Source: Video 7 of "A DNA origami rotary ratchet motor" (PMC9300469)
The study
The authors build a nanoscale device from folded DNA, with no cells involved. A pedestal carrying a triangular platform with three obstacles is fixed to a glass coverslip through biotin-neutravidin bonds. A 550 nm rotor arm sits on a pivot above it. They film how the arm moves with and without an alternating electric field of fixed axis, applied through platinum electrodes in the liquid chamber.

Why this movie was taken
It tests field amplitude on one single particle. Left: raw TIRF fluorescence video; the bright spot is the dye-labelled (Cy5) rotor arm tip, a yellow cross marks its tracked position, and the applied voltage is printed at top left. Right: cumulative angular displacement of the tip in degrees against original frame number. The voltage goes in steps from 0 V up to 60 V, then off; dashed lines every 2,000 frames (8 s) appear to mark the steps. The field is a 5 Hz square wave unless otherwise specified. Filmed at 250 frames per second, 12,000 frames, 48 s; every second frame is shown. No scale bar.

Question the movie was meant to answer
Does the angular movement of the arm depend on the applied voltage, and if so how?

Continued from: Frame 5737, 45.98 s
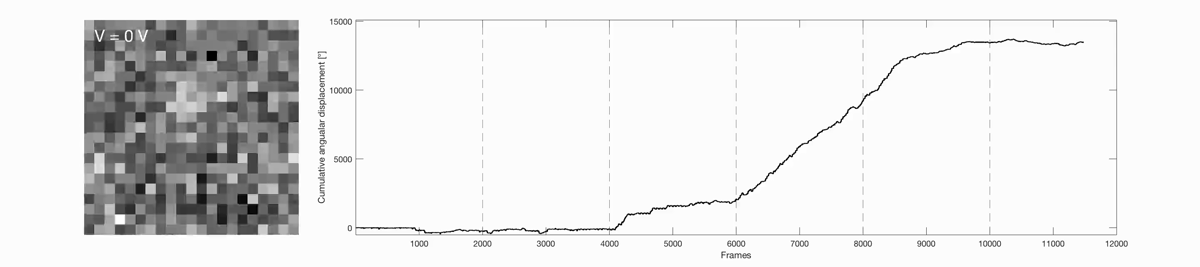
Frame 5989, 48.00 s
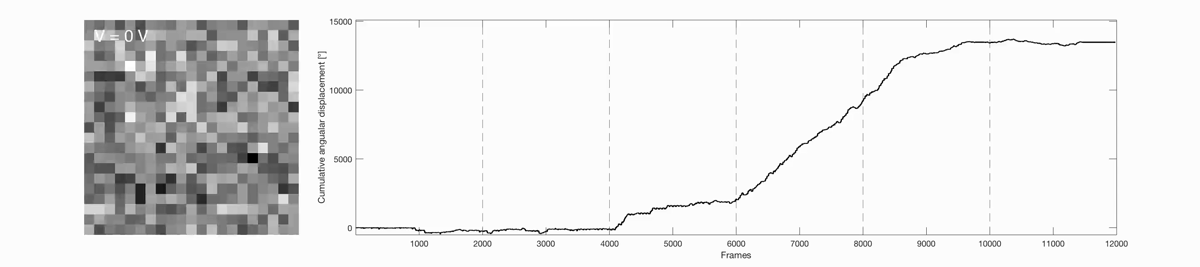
The undriven arm keeps wandering, but its Cy5 tip is now too weak to follow continuously, so the last 2 s say little about its motion. A faint patch remains near the upper site until about 46.9 s. Weak patches then appear on the lower side from about 47.0 to 47.4 s and back in the upper part by about 47.5 s, where they stay to the end. Each patch persists over several samples at one of the arm's two usual resting sites, so the arm probably crossed thermally between its wells and returned. The route taken cannot be seen.

Dimness lasting 2 s favours further dye bleaching over a brief blink or lift from the TIRF layer. The tip carries no mark after about 45.8 s and the trace is exactly level near 13,460°, a held value and not a stationary arm.

Across this one particle, net rotation was absent at 10 V, came in bursts at 20 V and was sustained at 40 V. At 60 V it was slightly faster, then faded while the arm still swung in step with the field. Turning therefore depends on voltage, but the late 60 V decline, and steps taken only in rising order, leave the exact law open.

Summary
The device is a folded-DNA rotor without cells or chemical fuel. Thermal kicks let its arm hop between two resting sites about half a turn apart, over barriers that are probably the platform's obstacles. An alternating field probably tilts those barriers, and an asymmetry in the device or its alignment turns the to-and-fro push into net rotation. At 0 V (0 to 8 s) the arm dwelt, then made roughly one negative turn. At 10 V (8 to 16 s) it wandered without net gain, and late in the step rocked by a few tens of degrees at 5 Hz inside one well. At 20 V (16 to 24 s) it gained about 2,100° in bursts, with rocking at the field's pace or trapping between them. At 40 V (24 to 32 s) it rotated almost continuously, gaining about 7,100°. At 60 V (printed from 32 to 40 s) it turned slightly faster until about 34.4 s, then slowed though still swinging fully, gaining about 4,200° in all. The swings stopped at about 39.1 s, probably because the field did. It then wandered without unwinding its roughly 37 turns. From about 45.8 s its Cy5 tip was too dim to track.

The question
Partly answered. The arm's angular movement depends on voltage: net turning was absent at 0 and 10 V, intermittent at 20 V and sustained at 40 V. Average net speeds were about 0.7 turns per second at 20 V and 2.5 at 40 V, so doubling the voltage more than tripled speed. Early 60 V reached about 3.4, but 34.4 to 38.6 s averaged only about 0.9. The dependence is therefore threshold-like at low voltage and stops rising, or falls, at high voltage. The second particle in the paper's voltage sweep agrees: nearly still at 0 and 10 V, about 1.1 turns per second at 40 V and 0.8 at 60 V, in the opposite sense. A simpler DNA rotor also showed no directed motion below 20 V, then a steep rise, a peak and a drop at excessive amplitude (PMC11066961). The cumulative angle drifts by a fraction of a turn while the tip stays put, so small gains should not be trusted. Two particles, rising steps only and a mid-step decline prevent a firm law.

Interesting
First, net turning faded during constant 60 V while the tip kept swinging between opposite sides at 5 Hz. A weakened field or a caught arm would not leave the swings so full, so rectification probably failed, with the arm driven over barriers both ways. The paper's own model animation also shows wide rocking with less gain at its strongest field. I am fairly confident of the swings, less of the cause, because the change came mid-step. Repeating 40 V after 60 V, randomising the steps, recording current and using brighter dyes would test it.

Second, at 20 V the arm rocked every half-period without net gain, with flips over within about 40 ms. Barrier crossing, not drag, may limit rotation there. I am moderately sure. Aligning every frame to a recorded field phase, and comparing platforms without obstacles, would test it.

Third, the accumulated turns did not unwind in over 5 s without field, while the paper's rotor with a torsional spring ran back by about 1,500° in some 10 s. This pivot probably stores little twist, though barriers could hold twist back. Longer recordings after many driven turns, using rotors without obstacles, would show any slow return.

